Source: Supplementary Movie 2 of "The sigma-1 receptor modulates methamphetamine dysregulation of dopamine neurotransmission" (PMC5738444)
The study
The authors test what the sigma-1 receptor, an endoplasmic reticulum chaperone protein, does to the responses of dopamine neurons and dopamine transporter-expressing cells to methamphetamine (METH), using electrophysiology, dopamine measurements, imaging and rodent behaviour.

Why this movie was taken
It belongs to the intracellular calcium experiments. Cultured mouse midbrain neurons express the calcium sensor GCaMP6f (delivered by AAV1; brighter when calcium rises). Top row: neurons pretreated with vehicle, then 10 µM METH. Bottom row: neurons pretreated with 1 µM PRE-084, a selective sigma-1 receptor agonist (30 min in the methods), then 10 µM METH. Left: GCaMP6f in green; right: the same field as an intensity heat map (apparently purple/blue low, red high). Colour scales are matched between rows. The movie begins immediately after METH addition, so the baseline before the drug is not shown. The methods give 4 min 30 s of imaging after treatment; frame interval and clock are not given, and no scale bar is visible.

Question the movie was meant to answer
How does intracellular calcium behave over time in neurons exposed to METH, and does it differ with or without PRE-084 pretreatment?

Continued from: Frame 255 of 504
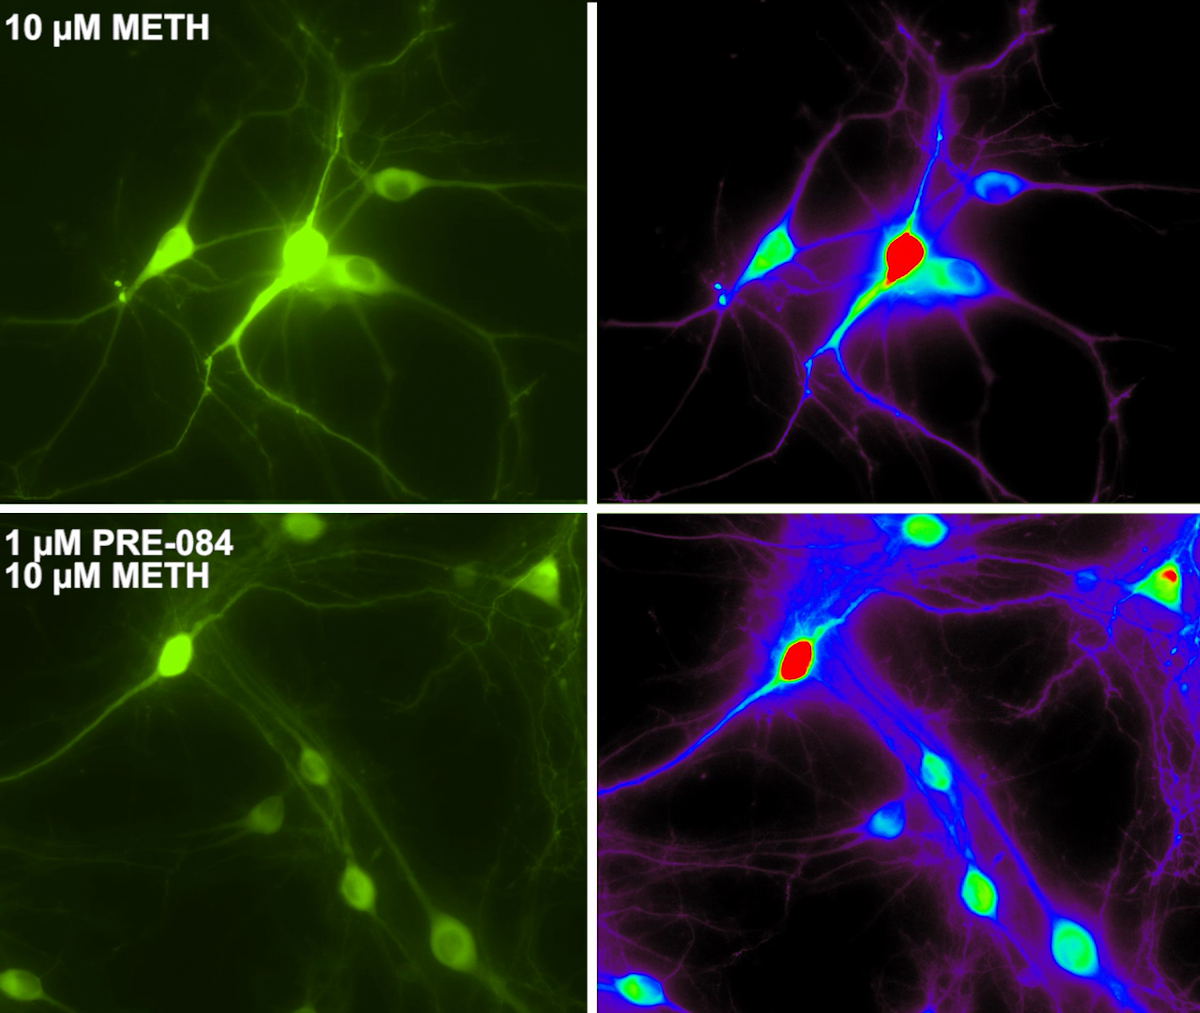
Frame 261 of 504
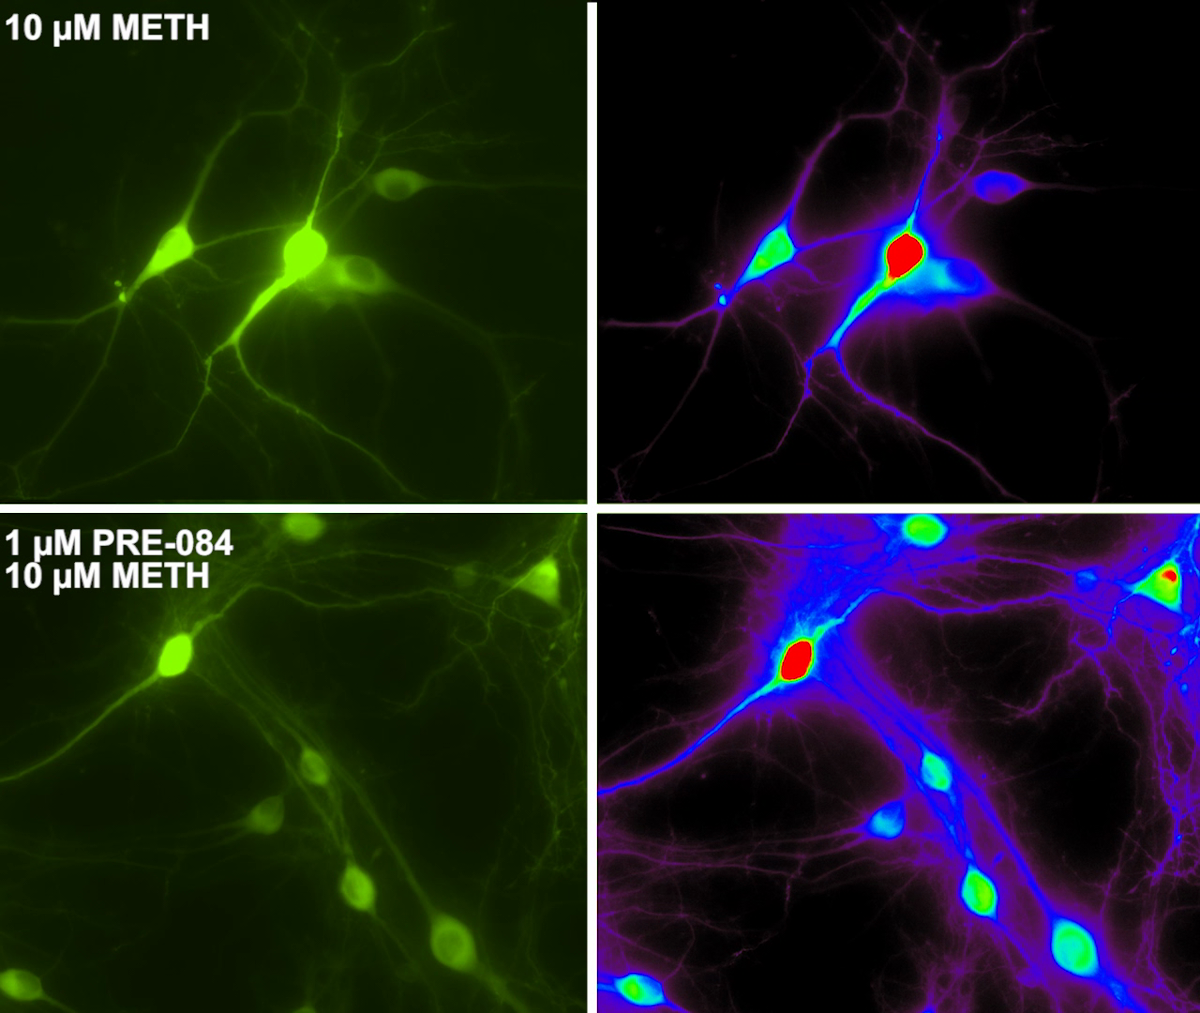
This vehicle event is brief: all three neurons begin clearing calcium at once. The small cell drops most in the first step, then declines more slowly as its cytoplasm dims around the nucleus and its long process fades. The adjoining soma and its process fade more gradually, while the brightest cell's dendrites and fine branches dim around a still-saturated soma.

This fits a single short volley, after which voltage-gated entry stops and pumps, exchangers and organelle uptake remove the load. The fast-then-slow fall is expected when clearance slows as calcium drops, although the sensor's own unbinding also shapes it. With no second burst in the partners, the adjoining soma does not accumulate calcium as it did when bursts followed closely, which supports summation as the source of its longer loading.

The far neuron and PRE-084 cells hold nearly steady, including the raised bundle soma, which stays close to its peak, so the decline is specific to the three active cells.

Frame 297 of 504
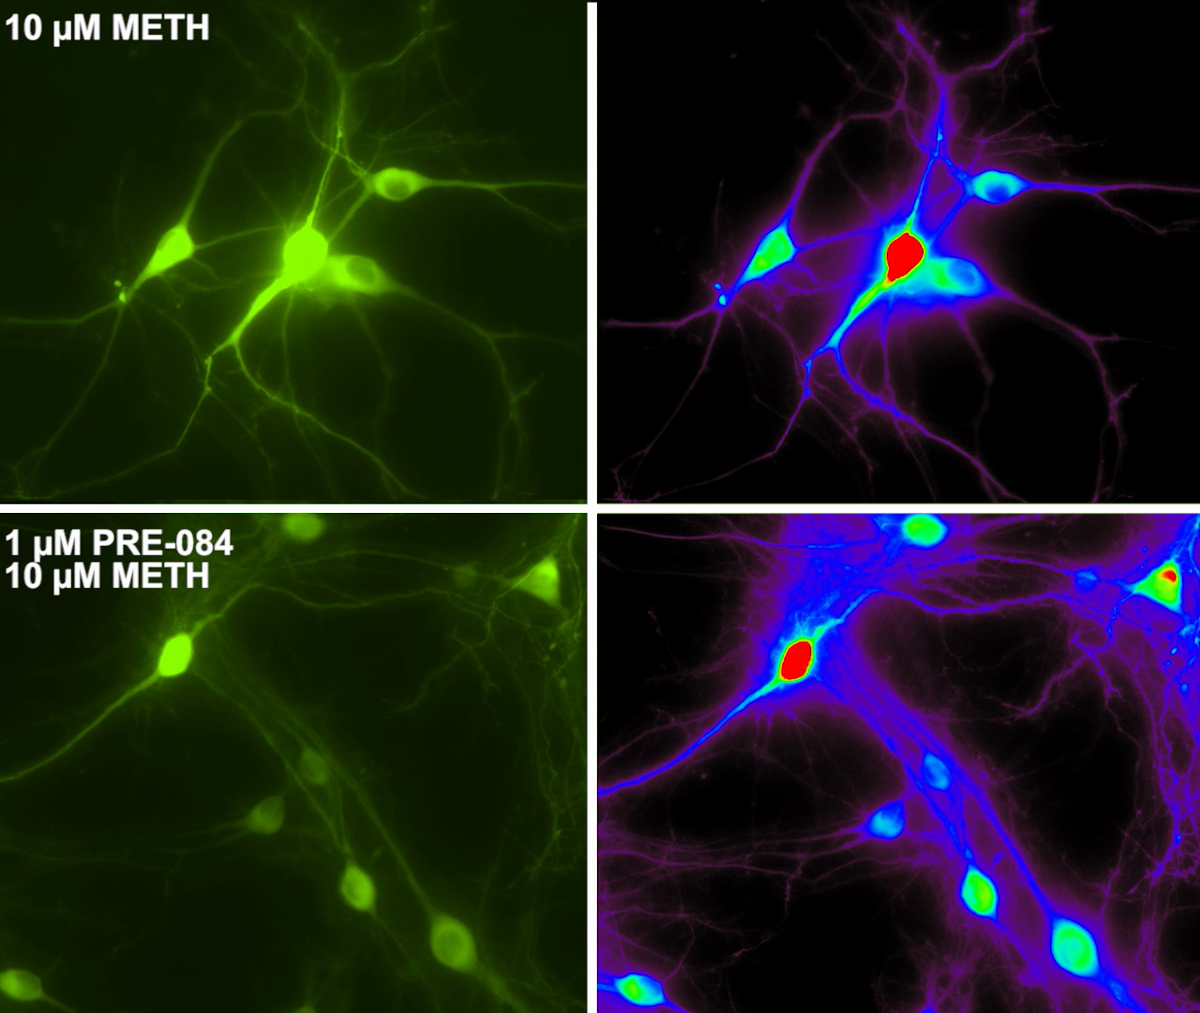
The vehicle partners fire three more shared calcium transients, at frames 265, 273 and 286, and a fourth begins at 297. Each time the small cell's cytoplasm and long process light up as the adjoining soma rises, and both largely clear before the next. The brightest neuron declines smoothly through the first two, ignoring them, then climbs on its own from about frame 290. At 297 the partners jump, the small cell's process lighting to the field's edge, while the brightest cell's dendrite, already raised, gains little. Near-regular volleys about 10 frames apart suggest rhythmic shared input, or a burst generator within the pair.

A neurite that meets the far neuron's dendrite, and fine branches nearby, brighten briefly around frames 262 to 268, though the far soma changes by less than 1%. This may be a local event, or another cell's axon passing there, so that neuron's surroundings are less silent than its soma.

In the PRE-084 field, the raised bundle soma dips, recovers partly until about frame 275, then falls smoothly to a dimmer state while most neighbours hold; the brighter soma next to it eases down too. The rise was therefore a slow, reversible transient, probably ending as bursts stopped and clearance caught up.

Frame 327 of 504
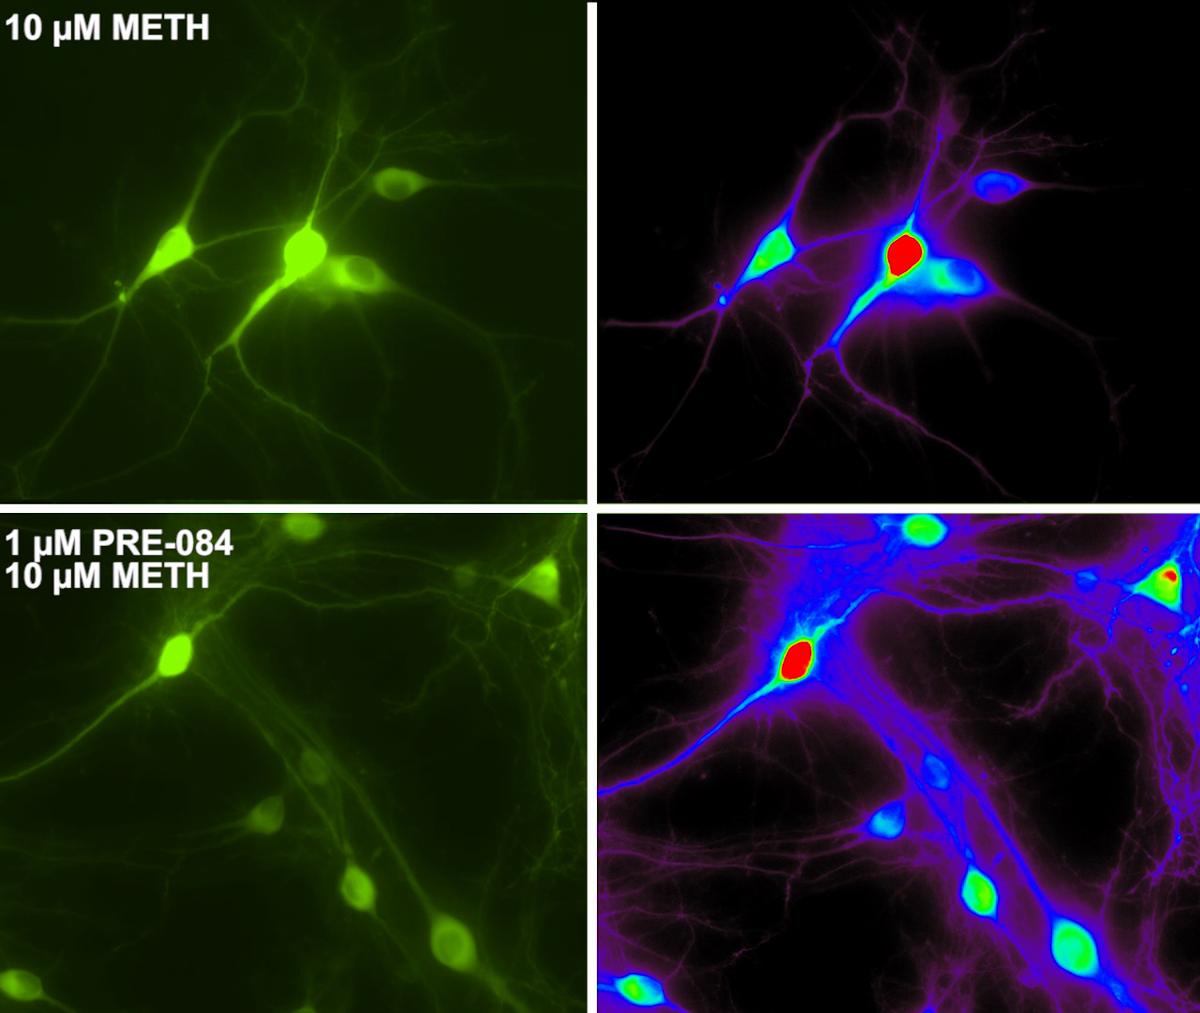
The vehicle partners go on firing shared calcium transients at short intervals. After the last jump collapses, the small cell and adjoining soma rise again at frames 304 to 305, less clearly near 312 to 314, and strongly at 319 to 321, their processes brightening each time. Since frame 254 such onsets have come roughly every 7 to 13 frames, closer together than over the preceding interval of sparse volleys. The brightest neuron surges separately, at 308 and 311 to 312, its saturated zone pushing into the proximal dendrite, fine branches and edge neurite, while the adjoining soma is falling. It then clears throughout the partners' next burst.

The brightest cell's peak thus falls between two partner bursts, and neither order is evident. Each cell's swings involve its own soma and branches, and the far neuron stays steady, so they are real calcium changes rather than glare or focus. The faster rhythm could reflect growing METH-driven excitability or irregular spontaneous bursting; without a baseline these cannot be separated.

The PRE-084 bundle soma fades further toward its quiet level, with only a slight bump near frame 319, and its neighbours change little.

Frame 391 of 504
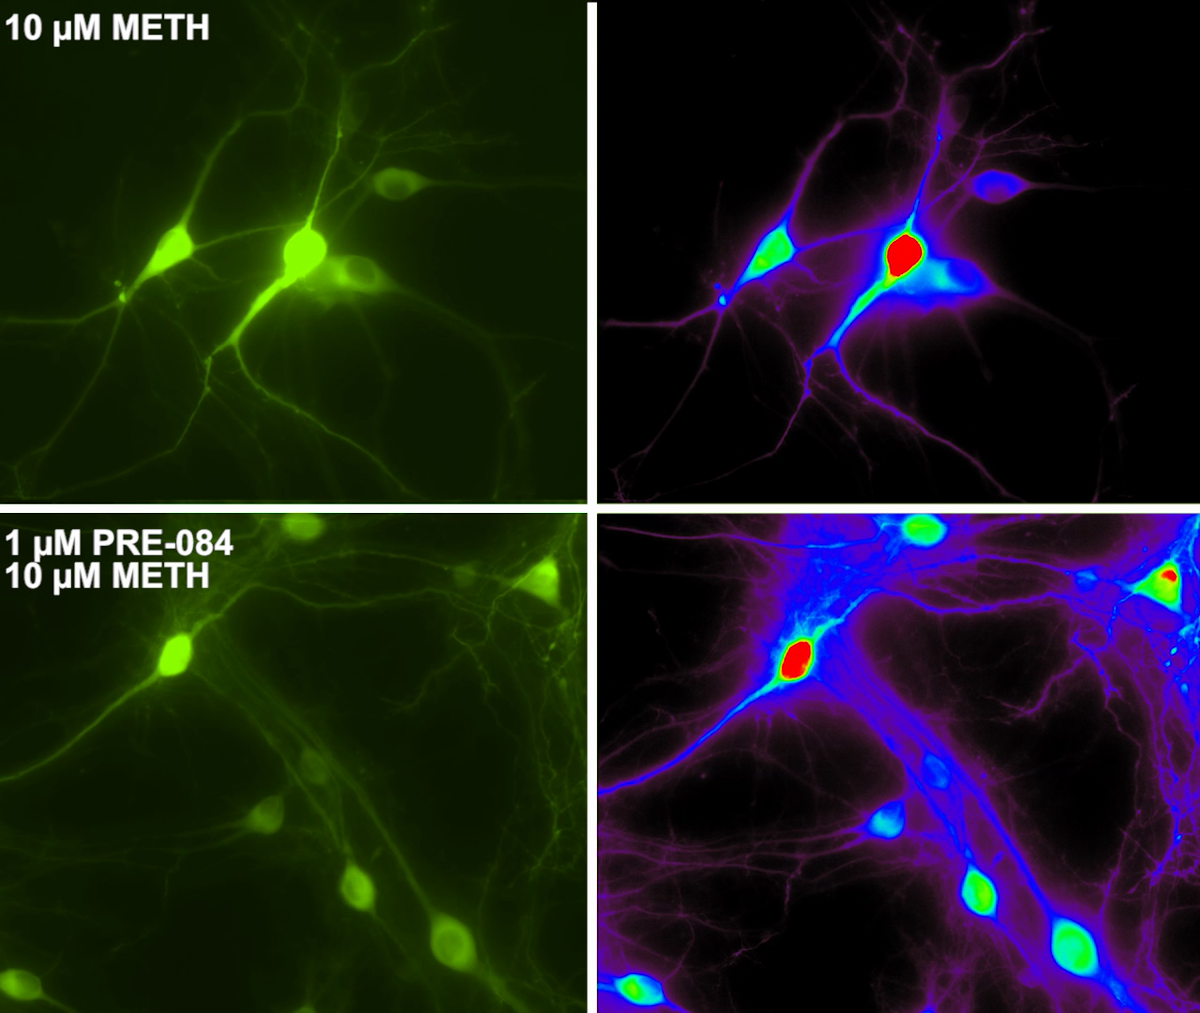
The vehicle partners fire several more shared calcium transients, then fall into a lull. After a small one at frame 328, they stay raised together from 342 to about 350 through repeated bursts, then jump briefly at 366 and 376. Each time the small cell lights up around its nucleus and along its process as the adjoining soma brightens, consistent with shared volleys of spikes, and both clear the load. The later jumps are smaller than those of the previous interval, so the drive may be weakening.

The brightest neuron keeps its own timing. Its proximal dendrite makes short, modest rises at 329, 341 and 368, close to partner events, and a slower one peaking near 384, when the partners are almost quiet. Saturation hides its soma, but fine branches and the dendrite agree. Partner firing and brightest-cell firing therefore overlap only at times.

The far neuron stays steady. In the PRE-084 field the bundle soma settles at its quiet level, but near frame 378 the nearby dim neuron and the brighter bundle soma take a small, abrupt step up, of only a few percent. That is probably a weak spike-driven rise, far smaller than the vehicle events.

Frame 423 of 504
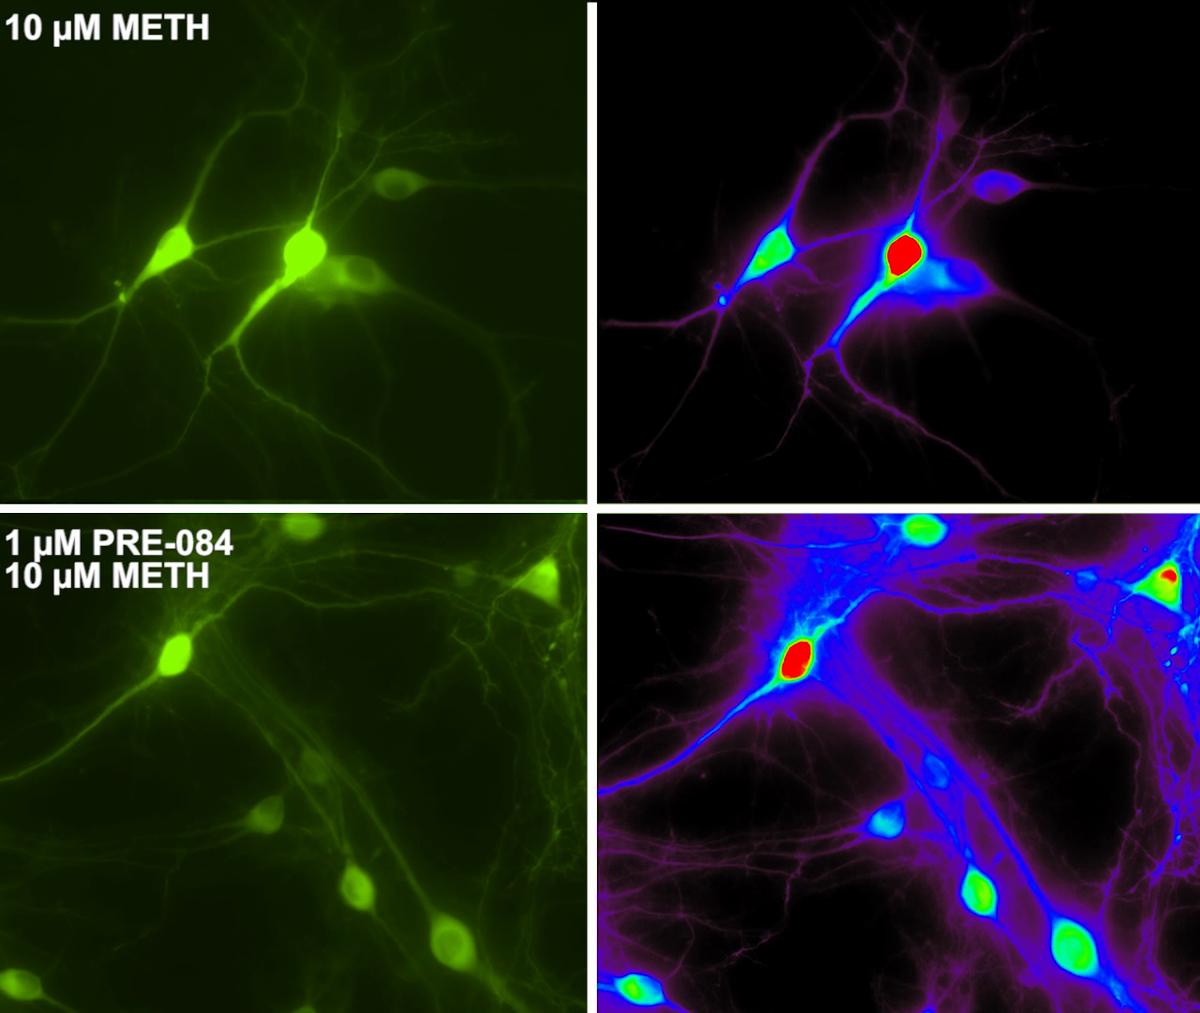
The vehicle partners stay silent through this interval while the brightest neuron keeps firing weakly on its own. Its proximal dendrite clears the last of its previous rise, then steps up at frames 402 to 403 and again at 411 to 412, each time by about 12% with its fine branches and edge neurite, before fading. These fit brief bursts opening voltage-gated channels, followed by extrusion; its soma is still saturated and cannot show them.

Neither partner responds clearly. The small cell stays low around its darker nucleus with a barely visible process, and the adjoining soma sinks to its lowest level yet, apart from ripples small enough to be glare. Activity in the brightest neuron therefore does not suffice to recruit them.

The far neuron is unchanged. In the PRE-084 field, the dim neuron beside the bundle and the brighter bundle soma now take a series of small steps, each only 1 to 3% and followed by slight decay, near frames 391 to 393, 404, 412 and 419, though not all steps appear in both. The pattern resembles low-rate firing with calcium summing between bursts. The large soma rises by about 6%. Both fields are thus active at low level, and a short window like this could not distinguish the treatments.

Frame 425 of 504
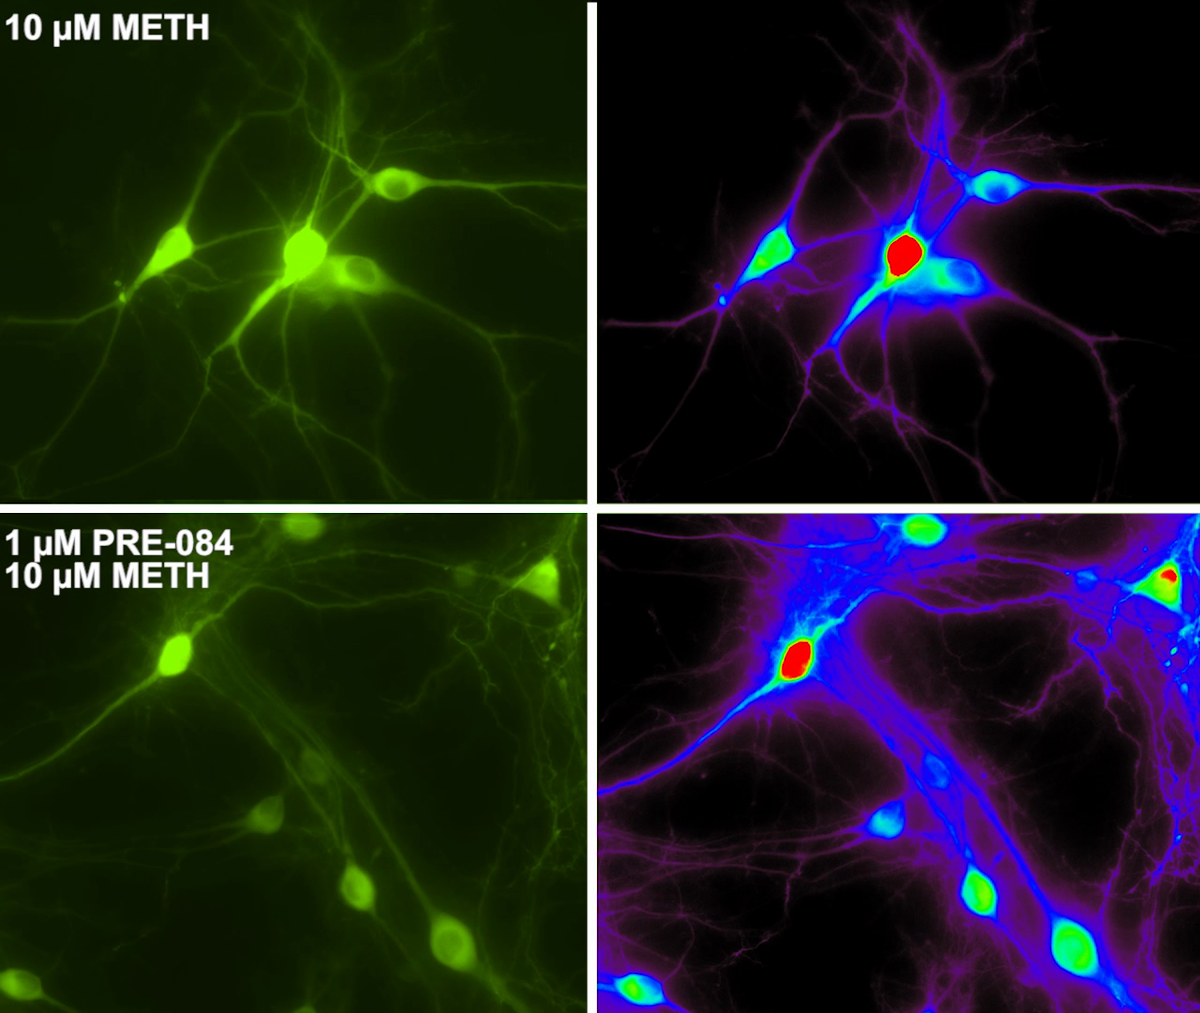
The two partner neurons end the lull with a joint calcium jump, consistent with a volley of spikes opening voltage-gated channels in both. They are still quiet one frame beforehand, then light up together: the small cell's cytoplasm doubles in signal around its darker nucleus, with its long process visible to the field's edge and its short branches back toward the brightest neuron, while the adjoining soma and its curving process rise too. Such an abrupt rise from soma to fine branches fits spike-driven entry better than a slow ER wave.

The brightest neuron's proximal dendrite does not strengthen, although its saturated soma could hide a rise. Soft processes crossing its opposite dendrite do light up, but these lead to the small cell. As in most earlier partner events, this favours shared input to the pair, or coupling between them, over recruitment by the brightest cell. The far soma stays steady, so the change is not one of light or focus. The PRE-084 cells show nothing comparable.

